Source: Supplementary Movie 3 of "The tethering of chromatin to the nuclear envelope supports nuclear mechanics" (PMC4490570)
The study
The authors ask how attachment of chromatin to the inner nuclear membrane bears on the mechanics of the nucleus, using fission yeast (S. pombe), which has no lamins. They track nuclear shape in living cells and probe isolated nuclei with optical tweezers.

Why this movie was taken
It is one of a set showing one nucleus per genotype. This one is heh2Δ, lacking Heh2 (Man1), an inner nuclear membrane protein that contributes to chromatin tethering. The nuclear envelope is marked by Cut11-GFP, a nuclear pore complex membrane protein; cells analysed were in G2. Right: three widefield z-slices (labelled z stack 6, 5, 4; 0.4 µm apart) in greyscale, with the computer-fitted contour in red; scale bar 1 µm. Left: the 3D contour rebuilt from the slices, coloured by size of local deformation (heat map, 0 to 200 nm, dark blue to dark red). Stacks were taken every 2.5 s; the caption says for 5 min, but the file has about 86 frames, so the exact span is unsure. Playback is stated as 3 frames per second. No clock is printed.

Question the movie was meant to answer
How does the shape of a nucleus lacking Heh2 behave over time, and where and how large are any deformations?

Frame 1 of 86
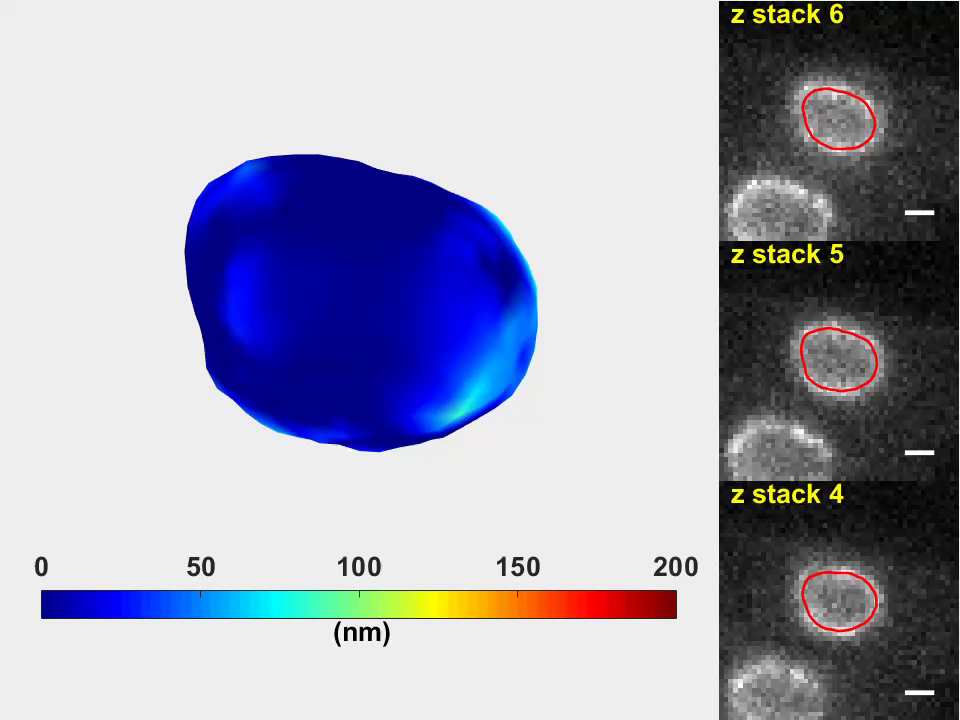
Without lamins, a fission yeast nucleus has to resist force with its double membrane, the chromatin inside it, and the links between them. Heh2, an inner membrane protein, provides some of those links, but this cell lacks it; other tethers, such as Heh1 (Lem2), presumably remain. In other work, interphase microtubules coupled to the envelope, notably at the spindle pole body, push on the nucleus while centring it, and chromatin tethers limit how far the envelope deforms and how slowly it recovers (PMC6829894). The experiment therefore asks whether losing Heh2 lets the surface yield locally, and whether it recovers.

At the start, the nucleus is closed and compact, with a fitted outline of about 2.6 by 2.1 µm. Cut11-GFP marks a continuous, slightly uneven rim in all three slices, as expected for pore complexes spread around an intact envelope. Its outline is a blunt, slightly angular oval, but most of the surface scores only 0–30 nm. One flank reaches roughly 80–90 nm, with weaker patches elsewhere along the edge. The score counts only surface lying outside the nucleus's own average outline, so this is an outward excess: a pull, a softer patch, or a small displacement of the whole nucleus could all produce it. The opposite end lies about 80 nm inside that average and so scores near zero. The excess is about half a camera pixel, so fitting error may contribute, and one time point cannot attribute it to Heh2 loss.

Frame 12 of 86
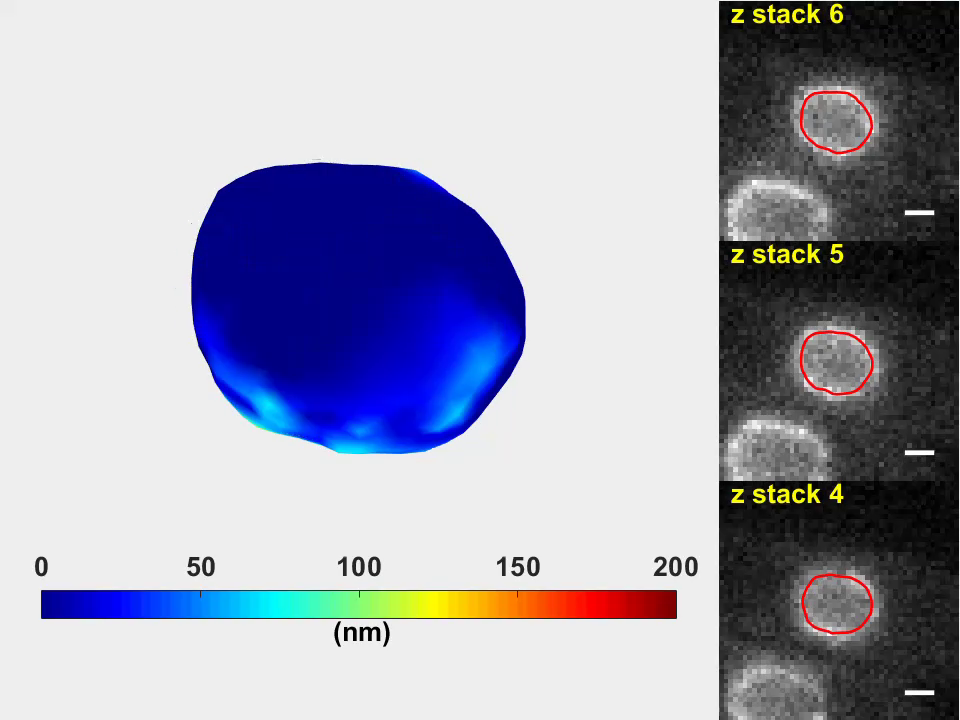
Over about 27 s, the envelope moves outward at one site after another and returns, so its shape is still being restored without Heh2. The flank deformed at the start quietens, an adjoining patch reaches about 105 nm at frame 4, and the flank itself rises again to about 100–115 nm roughly 15 s in. One frame later it has relaxed to about 50–60 nm, while the end nearer the neighbouring nucleus reaches about 105–120 nm and largely flattens again within 5 s. The far end then reaches about 110 nm at frame 11 and drops to about 40–50 nm in one step. Now only patches of about 60–80 nm remain along the side facing the neighbour. The Cut11-GFP rim stays closed, without a lasting bulge or bleb.

This recovery suggests that membrane tension and the remaining chromatin tethers can restore shape against small loads. Microtubule ends elsewhere grow at a few µm/min, or about 100 nm per frame, so brief pushes that shift or bulge the nucleus are plausible, but no microtubules are labelled here. The peaks are smaller than one camera pixel (about 160 nm), and the single-frame ones could be fitting noise or movement between slices. The recurrent flank is a better candidate for a repeatedly loaded or softer site.

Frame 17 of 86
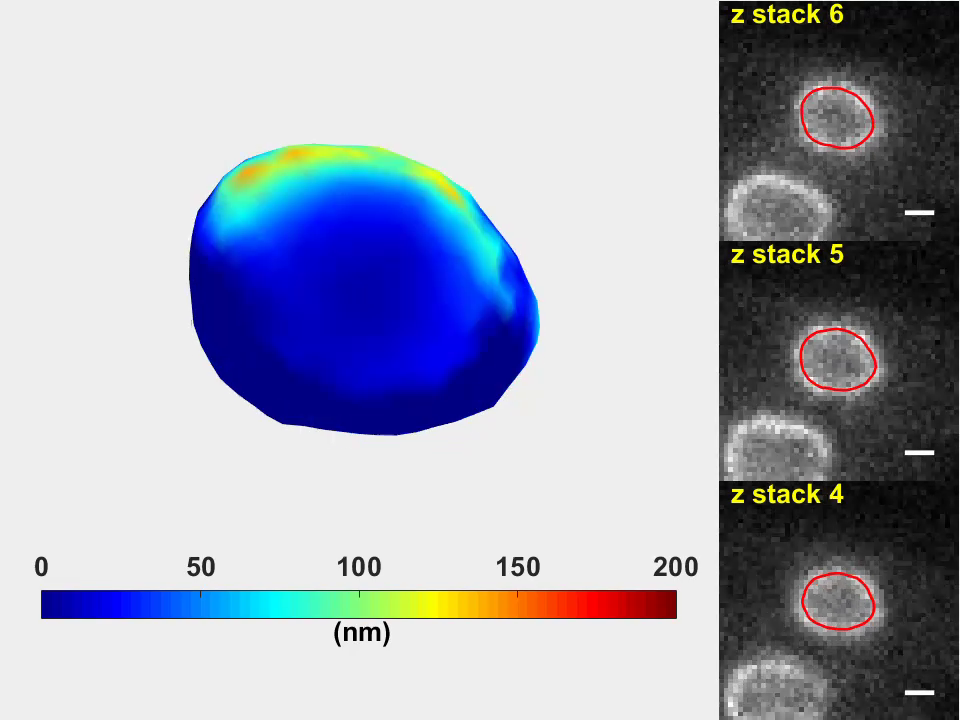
The envelope of the heh2Δ nucleus now yields over a much wider area than before. The patches facing the neighbouring nucleus fade, weaker ones of about 60–90 nm flicker along an adjoining flank for 5 s, and most of the surface is quiet at frame 15. Then, within one 2.5 s step, a band along the side away from the neighbour rises to about 120–145 nm, while the opposite side stays near zero. The Cut11-GFP rim remains closed, and one end has become slightly more drawn out.

Such one-sided movement would fit a force applied to the nucleus, perhaps by microtubules, with chromatin too loosely tethered to share the load; that is a guess. But the nucleus has shifted towards the deformed side, its neighbour has also moved that way since frame 12, and the slices are now offset, so motion during the stack could exaggerate the band. Whether the band persists is the test; a single time point cannot show softening.

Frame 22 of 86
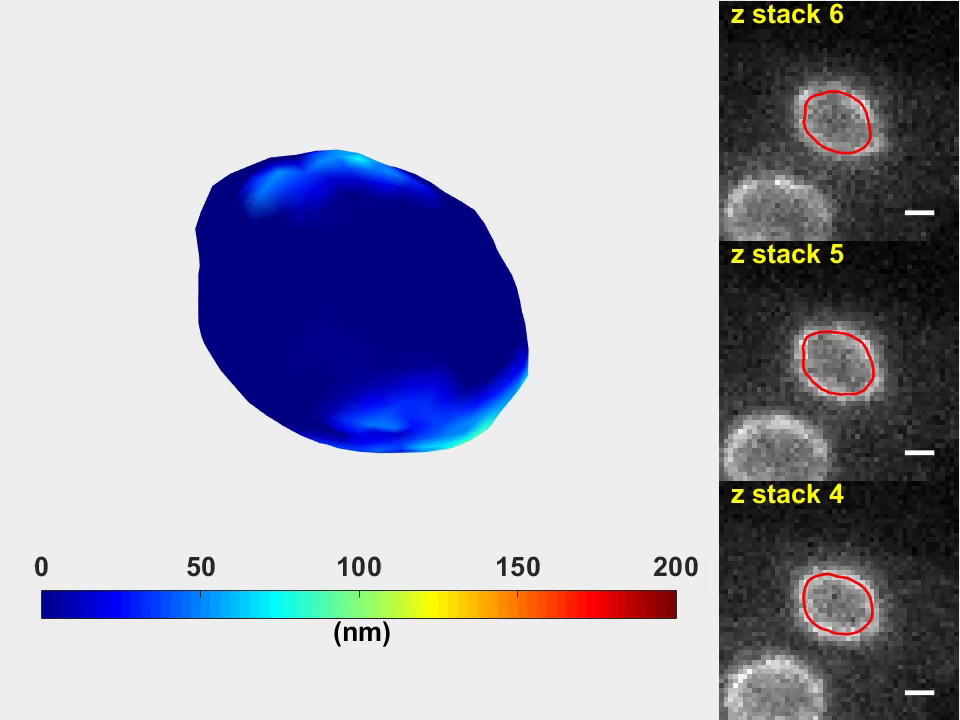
The envelope releases the broad one-sided band within one 2.5 s step, so that band was no lasting softening; its single-frame life and the slight return of both nuclei favour motion during the stack as a contributor. Smaller deformations then keep coming and going at two sites. The end that was already drawn out reaches about 120 nm at frame 18, quietens and returns to about 125 nm at frame 21, while the opposite shoulder peaks near 110 nm at frame 20. By frame 22 both have eased to about 60–90 nm and the flanks between them are quiet.

Over the last 5–7 s the nucleus has become a more oblique oval, with the deformed regions near its two ends. Opposed loads along that axis, perhaps from microtubules, could stretch it this way, but a slight rotation of an oval nucleus could give a similar paired pattern. The Cut11-GFP rim stays closed, so the envelope reshapes without blebbing.

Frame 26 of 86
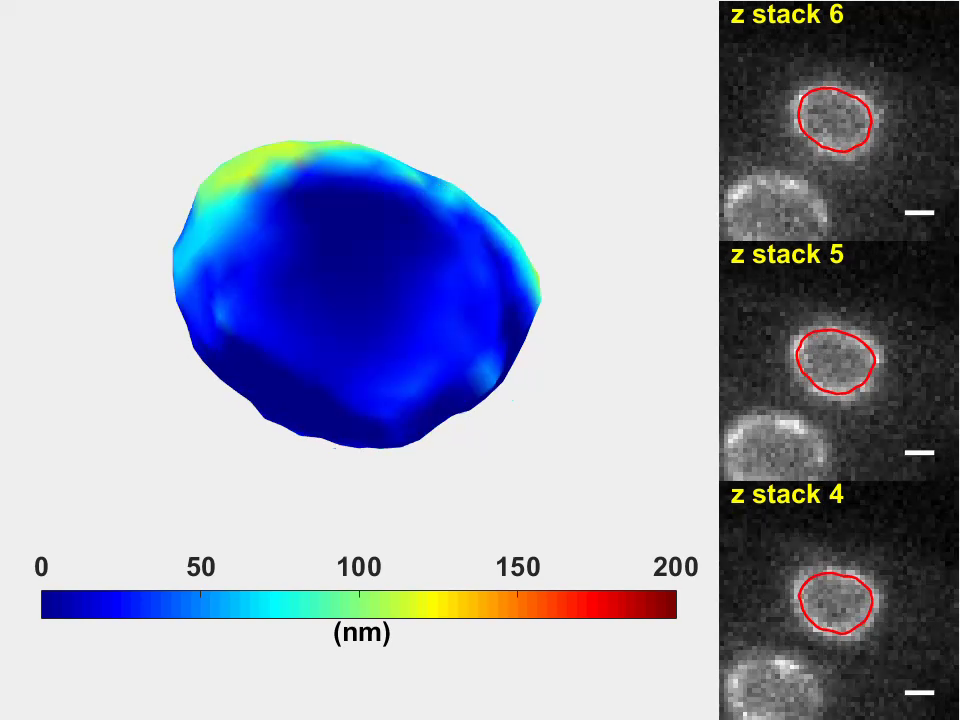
The envelope first relaxes almost completely, then yields again at several places and holds one of those deformations for longer. At frame 23 nearly the whole surface is close to zero, so the paired end deformations were released within 2.5 s. From frame 24 one end of the nucleus stays raised for three frames (about 110, 135, then 110 nm). The opposite side is less steady, at 60–90 nm before its shoulder reaches about 120 nm at frame 26.

The fitted nucleus has widened by roughly 10%, and its long axis has swung. Sustained loading of a compliant envelope, perhaps by microtubules, would fit the persistent end, but rotation could contribute. The Cut11-GFP rim itself widens less than the contour, so part of the apparent stretch probably comes from the fit settling closer to the rim. The rim remains closed without a bleb, and 5 s is too short to call that end permanently soft.

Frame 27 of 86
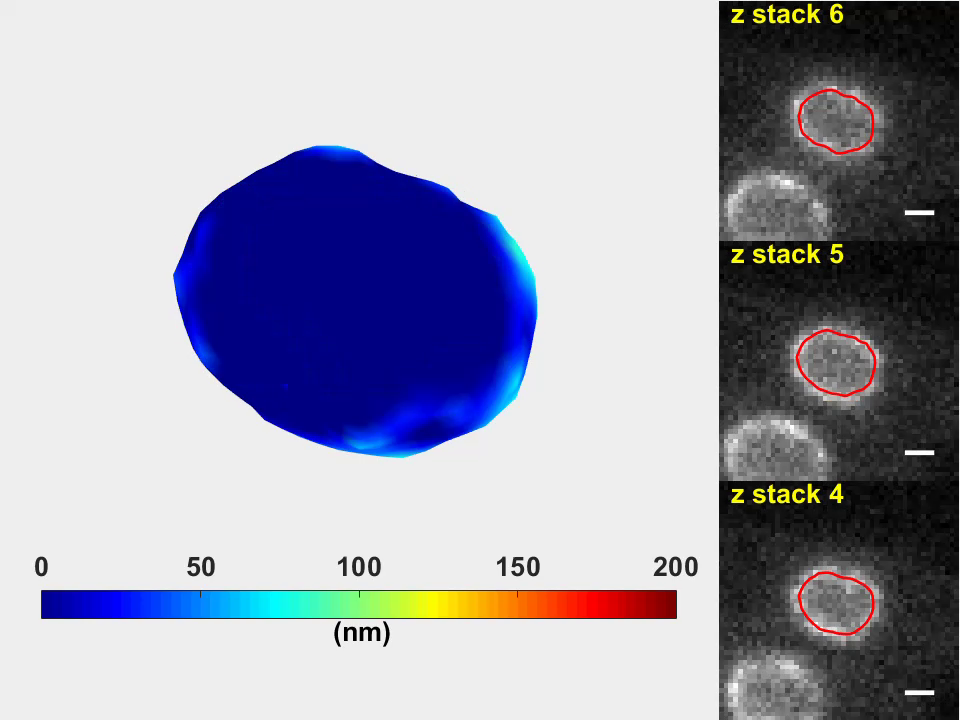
The envelope gives up its newest deformation at once but its longest-held one only in part. The shoulder that had just reached about 115–120 nm falls below roughly 40 nm within one 2.5 s step. The far end, which had stayed raised for three frames, eases from about 110 nm but still holds about 75–80 nm along its edge. Weaker patches of about 55–70 nm appear on the adjoining side, while most of the surface scores near zero. So the brief deformation was fully reversible, and without Heh2 the membrane and remaining chromatin links still restore that part of the shape; the longer-held end has only begun to recover.

Removal of a load from the shoulder, for instance a microtubule shrinking away, could explain so quick a release, but that is a guess. The reconstructed nucleus also shifts by roughly 100 nm away from the released shoulder, towards the newly scored side, and its Cut11-GFP rim moves about 50 nm the same way. Displacement therefore probably accounts for much of the exchange. The rim stays closed, and the nucleus keeps its size.

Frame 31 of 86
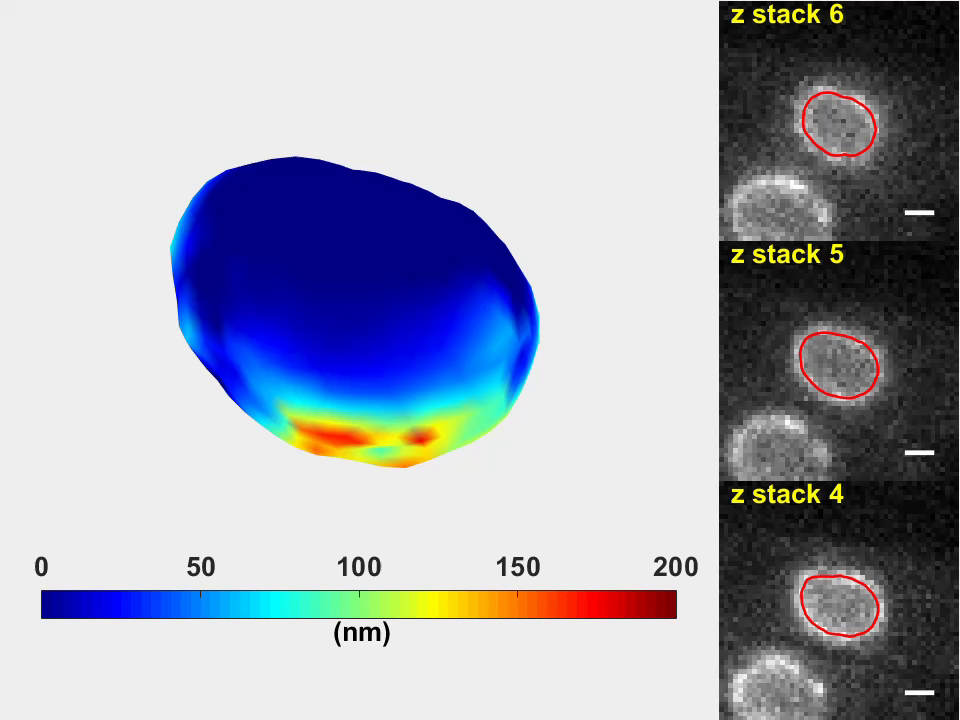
The envelope now yields repeatedly along one flank and reaches its largest deformation so far. The flank carrying weak patches at frame 27 rises to about 130–140 nm one step later, eases over the next 5 s to a narrower patch still near 110 nm, then jumps at frame 31 to a broad band peaking around 170–185 nm. The opposite edge, raised to about 100 nm at frame 30, falls back to near zero. This flank has therefore stayed deformed for four consecutive time points, making it a better candidate for sustained loading, or weak chromatin support, than the earlier brief patches.

The final jump needs more caution: the whole fitted nucleus moves by about 100 nm towards that flank in the same step, so displacement probably supplies much of the peak. A microtubule push or pull could do both, but none are labelled. The Cut11-GFP rim stays closed without a bleb; whether the flank recovers remains open.

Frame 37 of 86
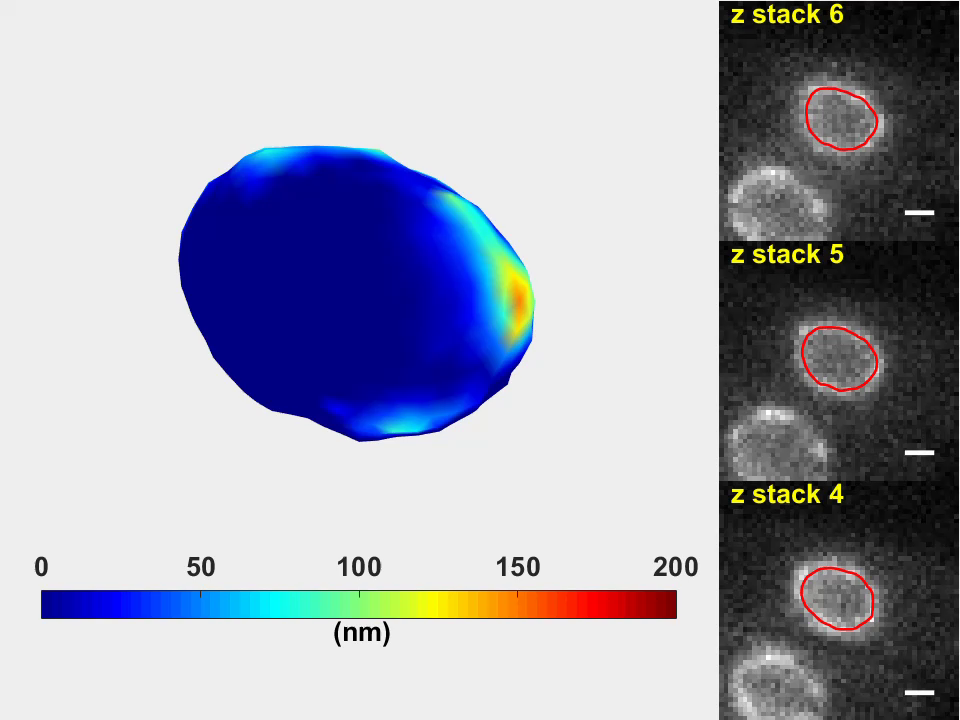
The envelope holds its deformation longer than before, but the yielding region moves. Over the first 2.5 s the deformed band passes from the flank to the adjoining end, away from the neighbouring nucleus, still peaking near 165–175 nm. It eases to about 105 nm at frame 34, rebuilds to roughly 150 nm, and falls below about 60 nm at frame 36. Counting from frame 28, this side stayed raised for about 17–20 s and still released, which argues against permanent softening.

At frame 36 that end draws in by roughly 100–150 nm, well inside its average position, which the outward-only score shows as near zero. At frame 37 it moves out again by about 150 nm and scores about 145 nm, while the opposite end hardly shifts. This favours local reshaping over simple displacement along the axis, although the uneven fit at frame 36 leaves room for contour error. A fluctuating push or pull, perhaps from microtubules, on weakly supported envelope could do this. In the same step the nucleus also moves about 60 nm sideways, away from the neighbour, while the neighbour hardly moves, so displacement contributes on the flanks. The Cut11-GFP rim shows no bleb.

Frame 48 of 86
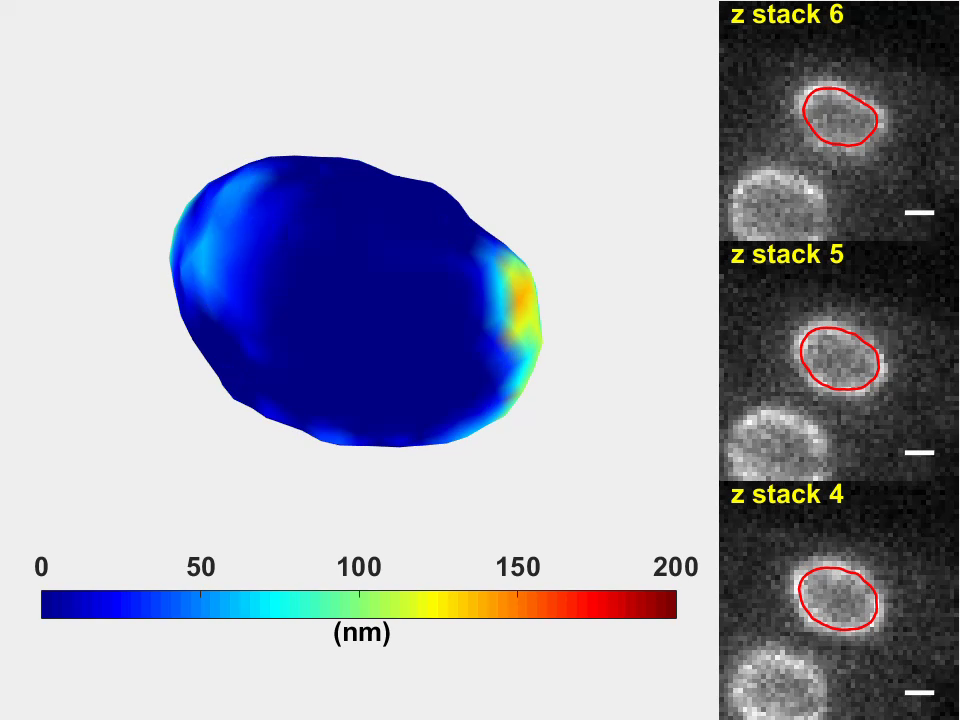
The envelope now gives way at both ends of the nucleus rather than mainly at one, and the far end is drawn out sharply. That end, facing away from the neighbouring nucleus, first shifts its deformation from about 145 nm to the adjoining shoulder at roughly 110–120 nm, and by frame 41 is almost quiet. It rises to about 90 nm at frames 42–43, falls to about 40 nm one step later, then climbs through about 105 nm at frame 46 to roughly 180 nm at frame 47 and eases to about 140 nm by frame 48. The opposite end fluctuates between about 65 and 110 nm from frame 41 to 46, before easing.

At the peak the far end stands about 130 nm beyond what displacement, rotation and size change would give, and the Cut11-GFP rim itself bulges by about 100 nm there. By frame 48 the fitted nucleus is about 170 nm longer than at frame 37, with a shallow dip beside the deformed end. Displacement would not lengthen it, so this favours real stretching, perhaps by microtubules acting along its axis on weakly tethered envelope. Repeated return to one site suggests recurrent loading or weaker local support. The drawn-out end is already easing and the rim shows no bleb.

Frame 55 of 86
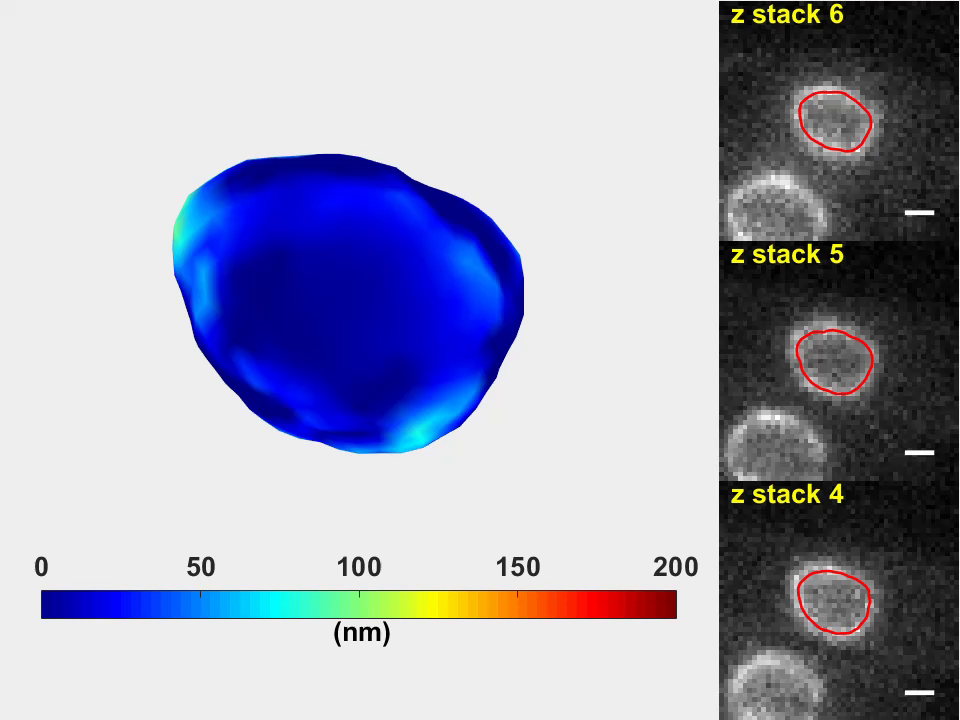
The envelope shows its highest score yet for a single time point, then drops back, so even this was reversible. At frame 49 the shallow dip beside the far end (away from the neighbour) fills out, and that shoulder peaks near 190–200 nm, close to the top of the scale, while the opposite end reaches about 120 nm. One 2.5 s step later both are at about 80 nm or less. Both ends rise again to about 110 nm at frame 51, then to about 140 and 120 nm at frame 54, with the larger deformation now at the opposite end.

The outline in the imaged mid-planes lies only about 50 nm beyond its average at the 190–200 nm peak, and the whole nucleus and its Cut11-GFP rim move about 70 nm toward that flank in the same step. Displacement and fitting error may therefore supply much of this peak. By frame 55 the fitted nucleus is about 100–150 nm shorter and rounder, so the stretch along the axis was also reversible. Paired loading along the axis, perhaps by microtubules, would fit, but tilting of an oval nucleus could mimic it. No bleb appears.

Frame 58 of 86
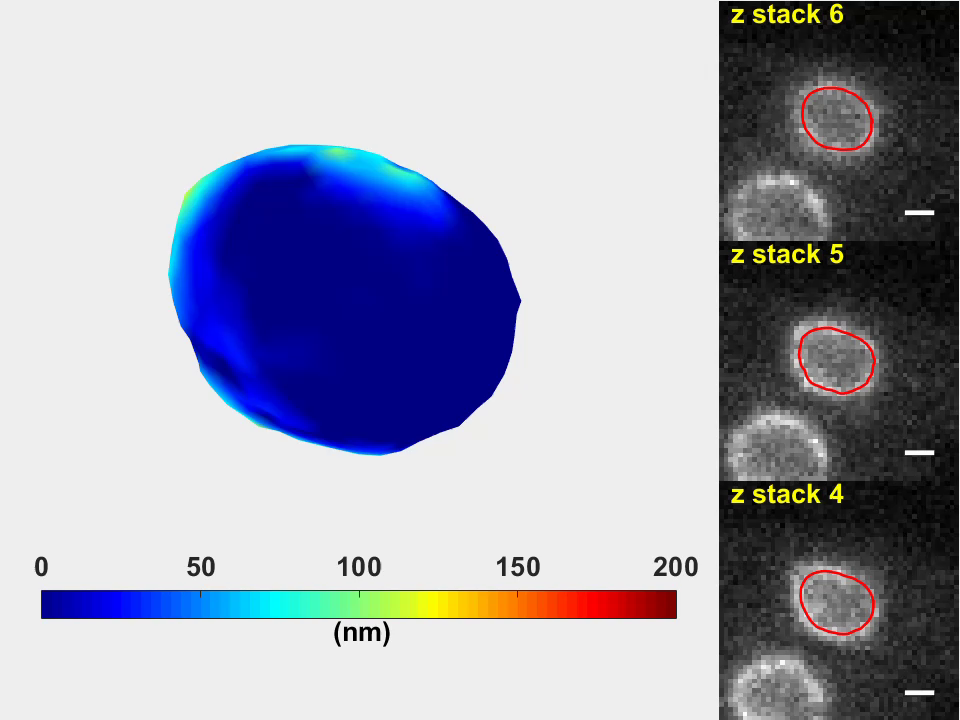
The envelope springs back almost everywhere, then yields along a different part of its surface. At frame 56, the deformations near the two ends have dropped to no more than about 60–70 nm in small edge patches. One 2.5 s step later, the flank facing away from the neighbouring nucleus rises to about 115–125 nm, with weaker patches at the adjoining end and on the opposite edge. That flank had been flattened, so the rise accompanies its rounding out rather than a new dent. By frame 58 it has eased to about 90–100 nm over a narrower stretch, while the adjoining shoulder reaches about 100–110 nm. The far end scores near zero because it has drawn in about 90 nm inside its average position.

An inward load being released, or an outward pull, could both round the flank; the movie cannot separate them. At frame 58 the nucleus moves about 70 nm toward its near end, and the neighbour moves with it, so shared motion probably explains much of the raised shoulder and the drawn-in far end. It does not explain the flank at frame 57, when the reconstructed nucleus moves only about 30 nm. The Cut11-GFP rim shows no bleb, which again suggests reversible bending without Heh2.

